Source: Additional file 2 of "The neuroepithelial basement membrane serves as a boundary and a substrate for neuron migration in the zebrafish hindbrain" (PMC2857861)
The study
The authors film and stain facial branchiomotor neurons in zebrafish embryos and test how the surrounding neuroepithelium affects their migration. Earlier work established that these neurons are born in rhombomere 4 (r4) and settle in r6 and r7.

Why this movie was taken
It is part of the basic description in live embryos with no mutation or knockdown stated. The embryo is tg(zCREST1:memb-mRFP1); tg(krox20BAC:GFP). Red is membrane-targeted RFP in branchiomotor neurons, outlining cell bodies and axons; green is GFP in r3 and r5, a landmark for the r4-r5 boundary. Confocal imaging, single panel, dorsal view; the printed compass gives anterior up and left on the left, and r4, r5 and r6 are labelled in the first frame. Filming started at 24 hours post-fertilization, one image every 6 min, played at 7 frames per second. No clock or scale bar is visible in the frames supplied.

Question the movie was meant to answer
How do the red neurons and their processes behave over time, in shape, position and contact with each other, relative to the green rhombomere landmarks?

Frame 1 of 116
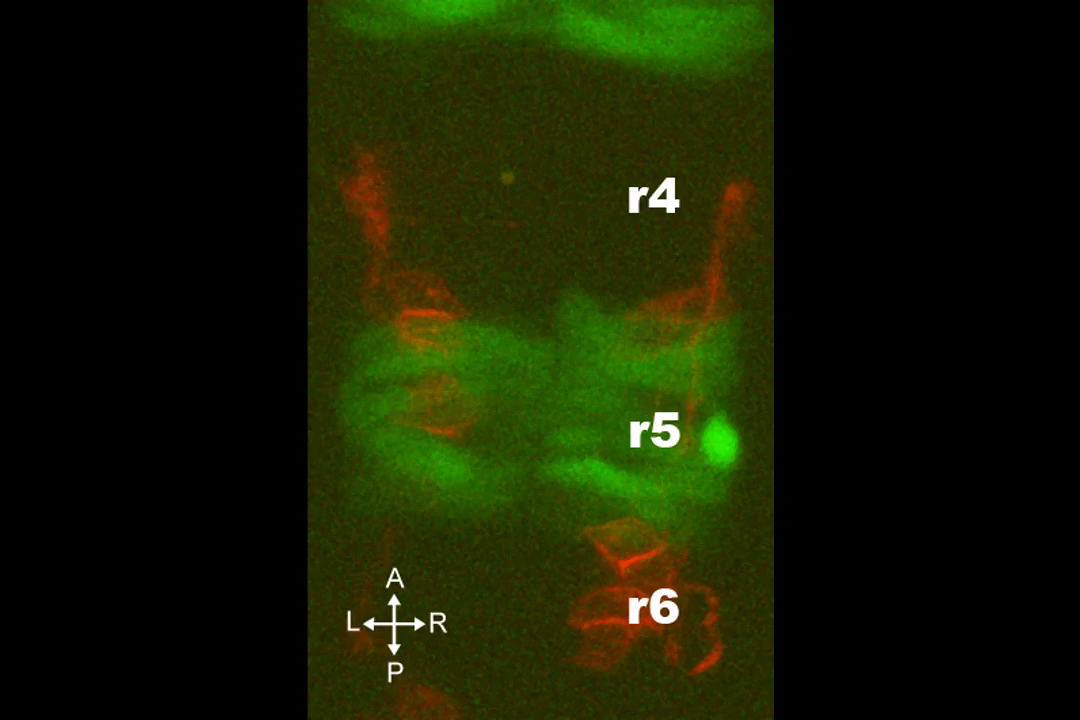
Facial branchiomotor neurons are in transit through the hindbrain at about 24 hpf. Earlier work shows that they are born in r4 and move posteriorly through r5 to r6 and r7, while their axons leave the brain in r4, so each cell body travels away from its exit point and draws out a trailing axon. Planar polarity proteins and contacts with the surrounding neuroepithelium are known to support this movement.

Here the two columns of neurons flanking the midline are at several stages. On the left, membrane-RFP outlines cells straddling the r4-r5 boundary and others within the GFP-expressing r5 epithelium; very faint, blurred membrane also lies farther back in left r6, so early cells may be there out of focus. On the right, some cells remain near the boundary while a cluster already occupies r6, presumably early migrants, although zCREST1 reporters also label efferent neurons born in r6 (PMC5055392). A thin process runs from lateral r4 back through r5 toward that cluster, as expected of a trailing axon and in favour of at least one r4-born cell, and thicker lateral bundles in r4 on both sides are probably axons heading for the exit.

Bright membrane lines within the groups suggest closely apposed neurons, though folded membrane at a single cell's edge could look similar. The movie can now test whether cells advance singly or in contact, and how their processes behave as they cross r5.

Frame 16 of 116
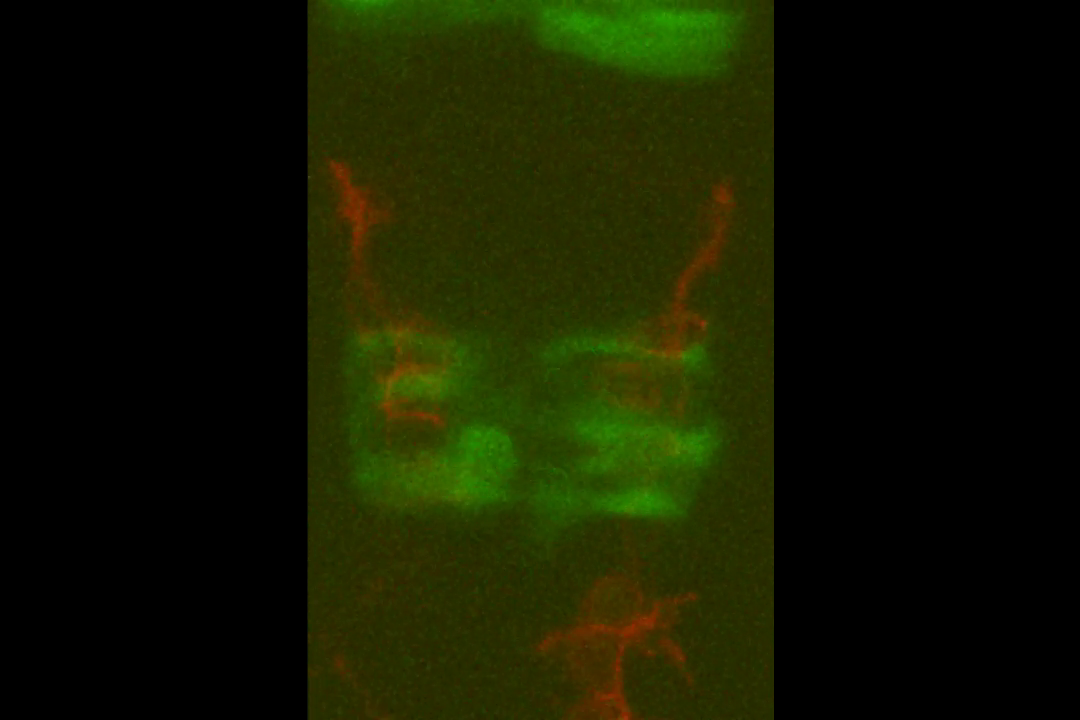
The right-hand facial branchiomotor neurons in r6 kept moving posteriorly as a loose, contacting group. Over about 60 minutes, because the opening image is held for the first six frames, their rearmost cell moved roughly one cell diameter away from the GFP-marked r5 border. A faint process still runs forward from the group toward r5, supporting the trailing-axon reading. The cells also reshaped: stacked, rounded outlines gave way to a branching array of membrane with processes reaching sideways and backward. These probably probe neighbouring neurons and neuroepithelium, though some branches may be cell borders seen edge-on.

Also on the right, a faint neuronal outline now lies inside anterior r5, so a follower probably crossed from r4. The left neurons shifted deeper into anterior r5 but did not clearly reach r6; the cell previously in mid-r5 cannot be followed with confidence. The r4 bundles persist, consistent with axons anchored along the exit route.

In posterior r5, rounded GFP-expressing cells appeared beside the midline, first just right of it and soon after a larger one to its left. They are possibly progenitors rounding up to divide at the ventricular surface, though no division is visible.

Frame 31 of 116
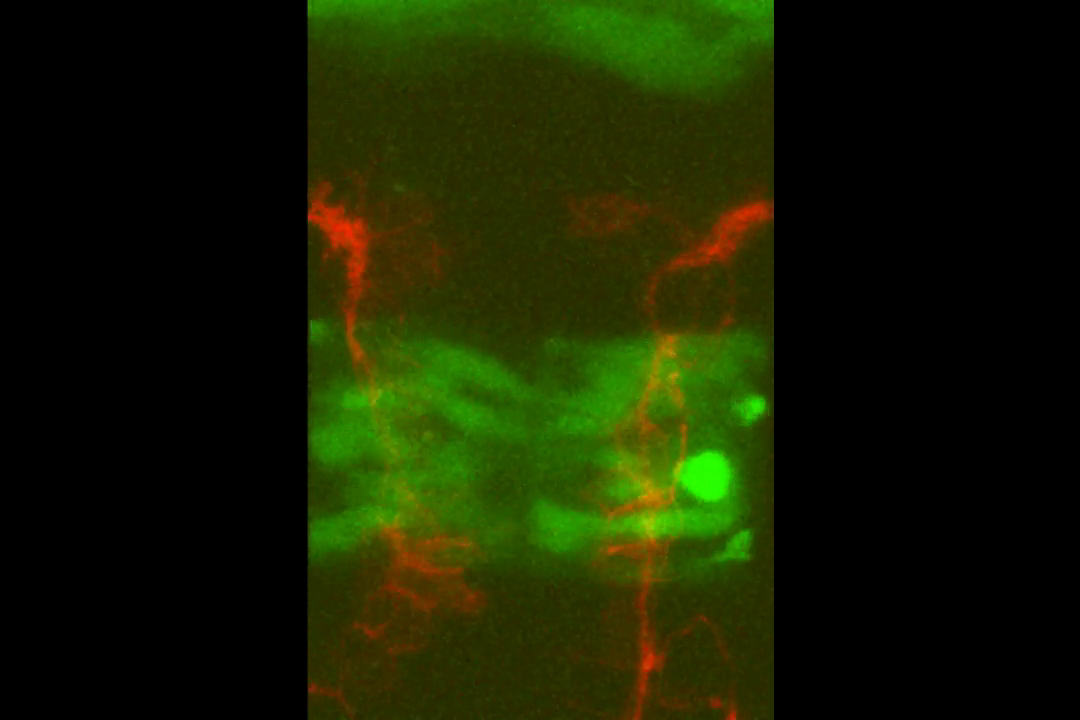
The left facial branchiomotor neurons have now moved from r5 into anterior r6, paying out axon behind them. Over about 90 minutes, neuronal outlines shifted from mid-r5 to the posterior GFP border and beyond it, leaving a thin process through r5 that joins the thick r4 bundle. This strengthens the trailing-axon reading: the r4 end stays in place while the cell body advances.

On the right, followers now fill r5 as a chain of touching outlines, continuous with a thick process running into r6. The strand probably combines axons from the r6 neurons with follower membrane, so later cells may travel along earlier axons, though contact alone does not show guidance. It splits around dark spaces in r5 and at the r4-r5 border, which could be neuronal bodies or enclosed neuroepithelial cells.

Beside this chain, a brightly GFP-labelled r5 cell elongates and rounds again without visibly dividing. Faint outlines in medial r4 are probably later-born neurons, although a focus shift could have revealed them.

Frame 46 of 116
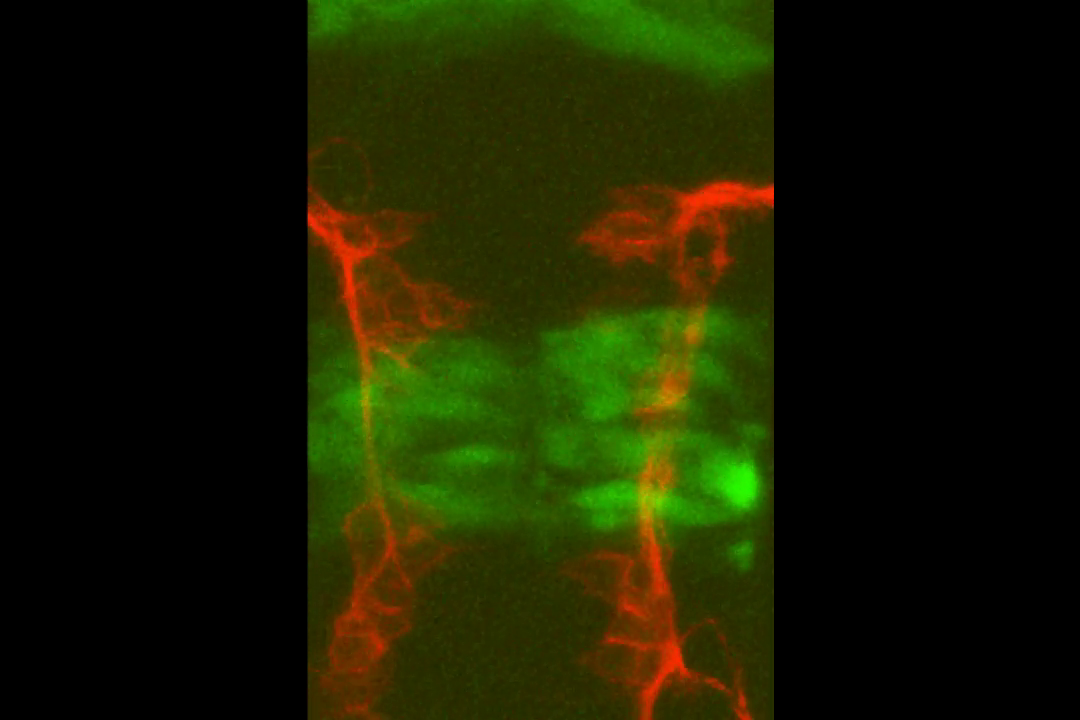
Follower neurons crossed r5 beside axons already laid there, and r5 is emptying into r6. On the left, a faintly outlined follower moved along the axon from mid-r5 to the posterior GFP border in just over an hour, joining a closely packed chain in r6. On the right, the r5 followers entered r6 and stacked on the medial side of the strand. Both axon tracts persist through r5, and the right one thickened into a near-parallel bundle, as expected if each passing cell adds its trailing axon. Existing axons may therefore serve as a track, although the epithelium could instead hold both to the same path.

Medial r4 neurons brightened and developed distinct outlines on both sides, and the left group now touches the bundle and extends into anterior r5. This favours a later cohort over a focus change alone.

The bright GFP-labelled cell remained compact for most of this interval without dividing, which weakens the mitotic reading; it may be dying.

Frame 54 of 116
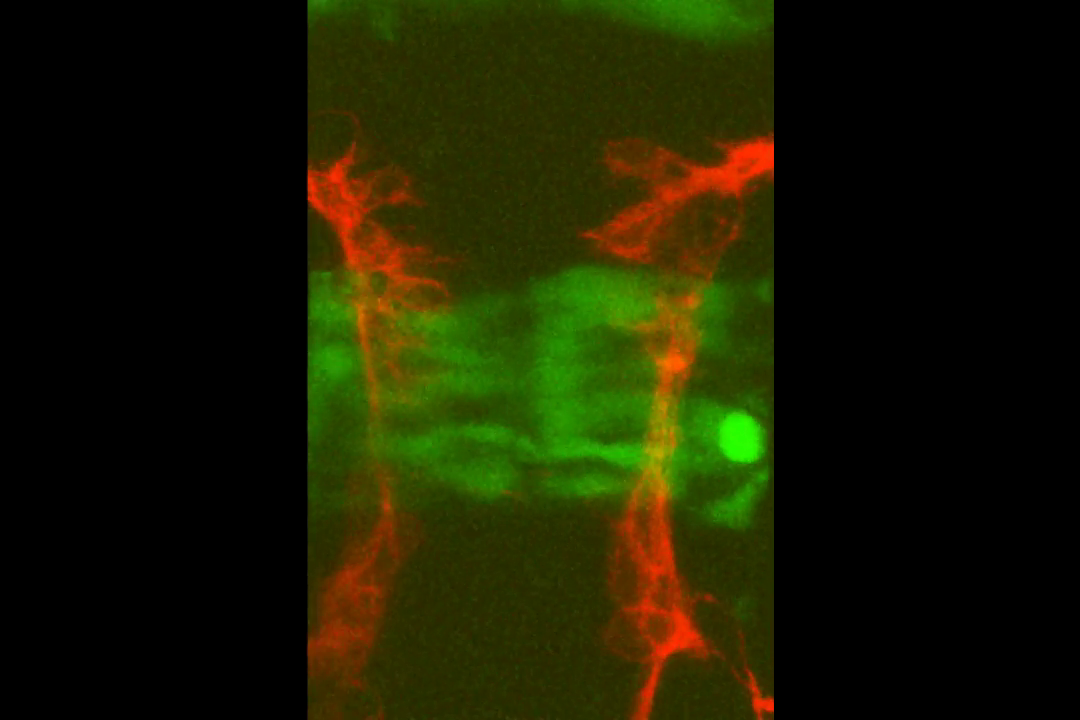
The later left-hand neurons are now starting the same crossing as the earlier cohort. Over about 48 minutes, the medial r4 group moved up to the GFP border, and faint membrane outlines spread into anterior to middle r5 beside the persisting axon. I judge this against r5 because the whole field drifted anteriorly. The left r6 chain blurred, probably from a focus shift, so its progress is unclear.

On the right, medial r4 neurons sharpened into a tapered group pressed against the axon bundle, with a point toward the midline that may be exploratory. Lateral to them, a membrane-lined space widened within about 20 minutes, then faint membrane covered part of it. It may be a rounding neuron body or an unlabelled cell enclosed by neurons. In r6, followers drew in their medial points and packed closer to the strand.

The bright r5 cell became a smooth sphere and stayed undivided, which fits a dying cell but does not exclude prolonged mitotic rounding.

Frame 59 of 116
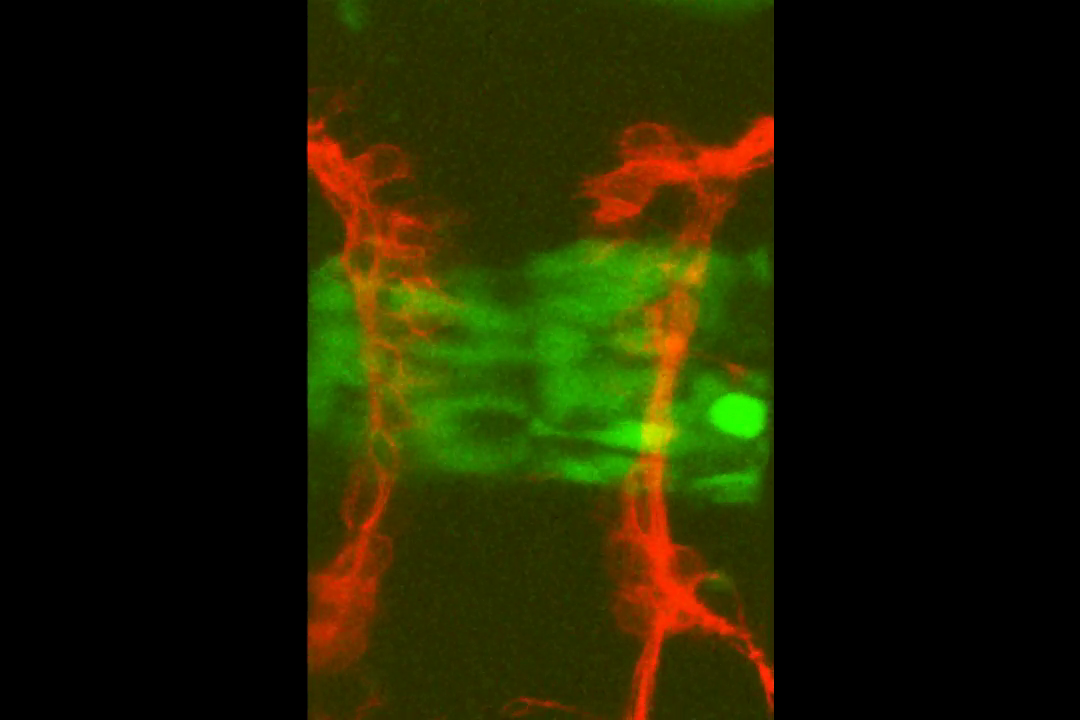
The later left-hand neurons are now filing through r5 beside the earlier axon, largely one behind another. Within 30 minutes their outlines spread from anterior and middle r5 toward its posterior border, forming a ladder of membrane attached to the axon's medial side. Near that border the strand opens around an oval space, with a longer loop just inside r6. These may be migrating cell bodies or unlabelled epithelial cells, and sharper focus on this side contributes to the change.

On the right, medial r4 neurons remodelled their tips within single 6-minute intervals: the midline point blunted, extended again, then broke into short fingers and lobes. Such rapid reversals suggest actin-driven probing. Faint outlines also gathered beside the bundle in anterior to middle r5, so more followers are probably entering.

A thin process with a brighter tip appeared lateral to the right bundle in r5; it resembles a growth cone but could have entered focus. The lateral r6 branch thickened. The bright GFP-labelled cell still has not divided.

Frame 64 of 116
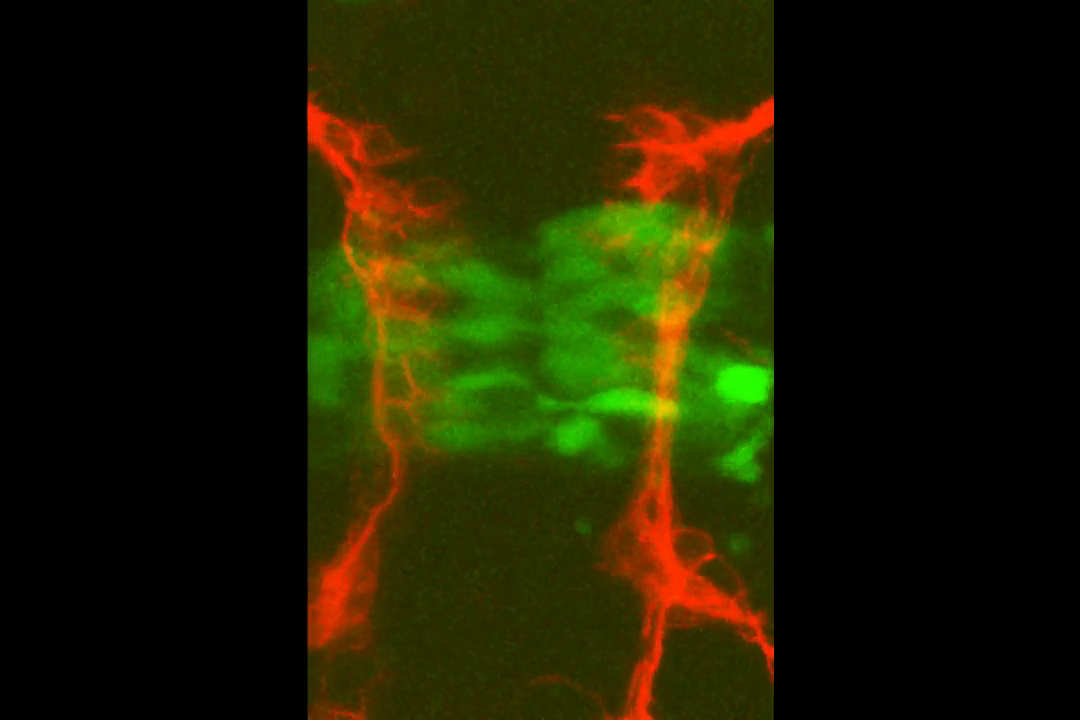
The right-hand r4 neurons are turning from sideways probing to posterior advance. Over 30 minutes their midline-directed lobes drew back and the group's posterior edge met the GFP-marked r5 border, while faint membrane spread medially into anterior r5. They may be pulling in competing protrusions as they commit to crossing, though spiky medial tips persist. A faint follower outline beside the bundle moved from anterior toward middle r5, judged against the drifting r5 borders.

On the left, the oval and the longer loop near the r5-r6 border closed, leaving a thin axon there. A migrating body that moved on into the r6 chain would explain this, but focus loss cannot be excluded. Behind it, outlines still crowd anterior r5, and short branches join the axon farther back.

The lateral r5 process faded without clearly extending, weakening the growth-cone reading. Near the midline, an elongated GFP-labelled r5 cell became compact within about 6 minutes, possibly rounding before mitosis; the older bright cell remains undivided.

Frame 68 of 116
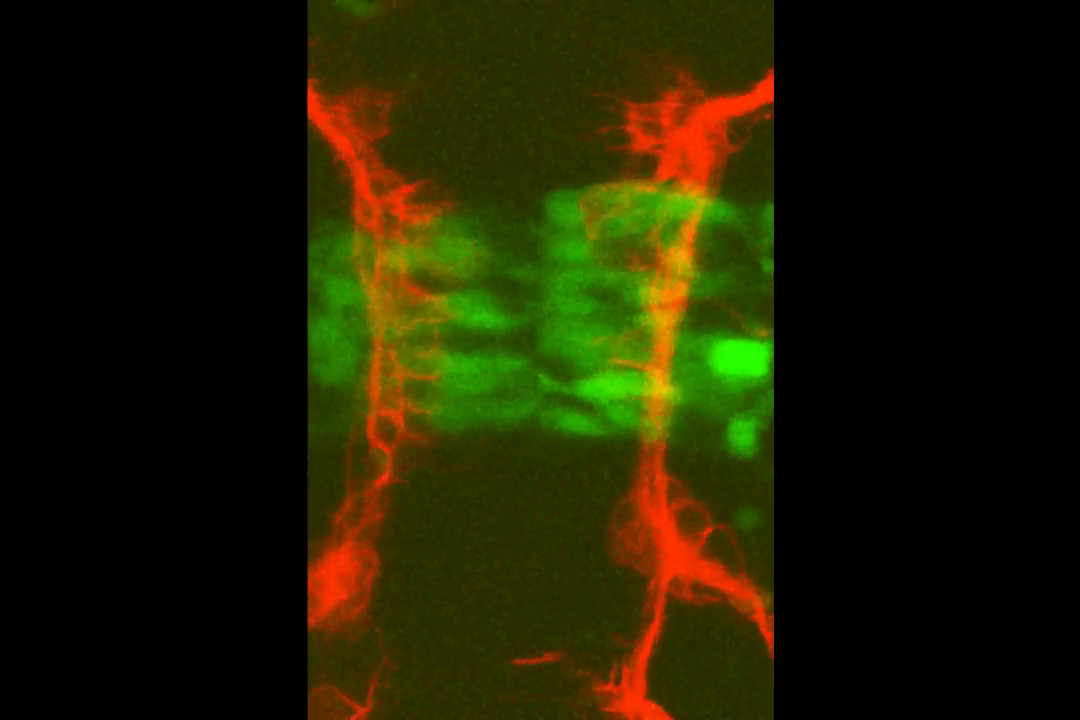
Facial branchiomotor neurons on both sides are now crossing r5 as files attached to the older axons. On the left, followers extended the ladder of outlines down to the posterior GFP border within 24 minutes, and a small ring now sits there, probably a cell body entering r6. Short medial processes at fairly regular intervals may be successive cells gripping or probing the neuroepithelium.

On the right, looping membrane strengthened in anterior r5, confirming entry from r4. Beside the bundle, a dark, GFP-free oval opened, bowed the axons laterally and closed again within about 12 minutes, leaving a straighter, thicker bundle. An r4-born body squeezing past would fit, since such neurons lack GFP, but a gap or focus shift could look similar. The r4 cells kept extending fingers toward the midline, so the earlier withdrawal was not lasting.

The compact midline r5 cell spread sideways within 6 minutes without resolvable daughters, weakening the mitotic reading.

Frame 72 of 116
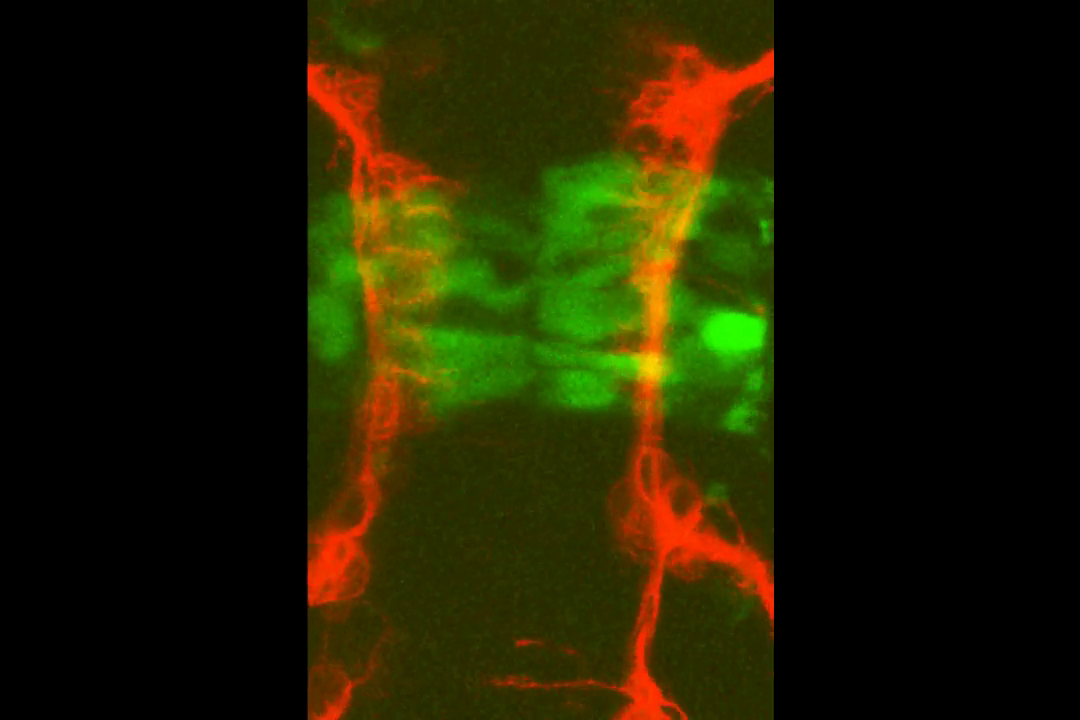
The right-hand r4 neurons are trading a wide, sideways spread for entry into r5 close to the axon bundle. The broad membrane loop in anterior r5 drew back within 6 minutes to a rounded outline straddling the GFP border, became a dark, flattened oval there, then narrowed toward the bundle. Compact outlines with short medial processes now lie just inside r5. A neuron testing the epithelium before pulling its body onto the axons would fit. The withdrawal means my earlier claim that the loop confirmed entry was too strong, as it may have been a protrusion or overlying membrane.

On the left, the ring at the posterior r5 border gave way to elongated outlines reaching into r6, supporting a cell body leaving r5. On the right, a narrow loop opened in the strand ahead of the r6 cluster, perhaps an arriving follower.

Two fine processes now run from the posterior right-hand group toward the midline. The anterior one was already in view in earlier frames and has lost its visible base, leaving a detached-looking end. The posterior one became joined to the group over about 12 minutes while its tip moved medially by well under a cell diameter, so focus may explain it as well as growth. Both probably belong to motor neurons behind the facial group.

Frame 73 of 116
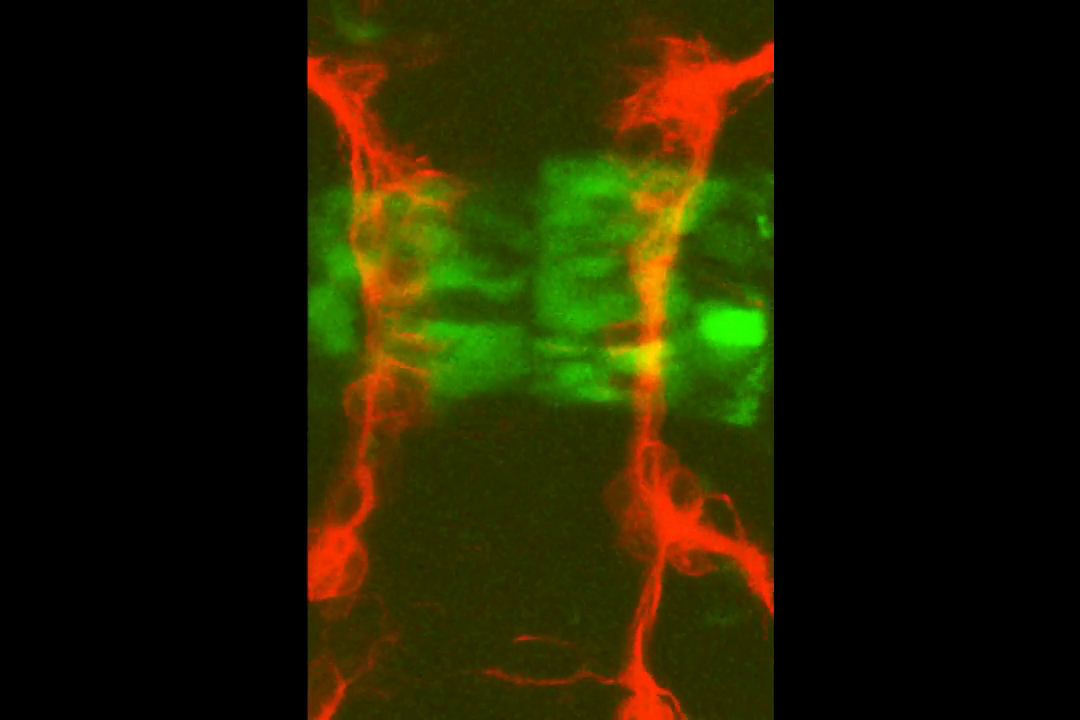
The right-hand followers are gathering into compact shapes against the axons in anterior r5. Within 6 minutes the fan of fine medial processes there gave way to a dense patch of membrane beside the bundle, and the bundle's medial edge bulged slightly farther back. Retraction of the probing processes as a body is drawn onto the axons would explain this, although one interval cannot exclude a focus shift. In r4, membrane now arches around a wider dark space next to the r5 border, and the group again tapers toward the midline, so sideways probing continues.

On the left, the elongated outlines just inside r6 became rounded ones on both sides of the axon. One or two follower bodies probably rounded up there after leaving r5, still in contact with the axon.

The process near the midline in the posterior right-hand group is now continuous but has not clearly lengthened, so growth remains unproven.

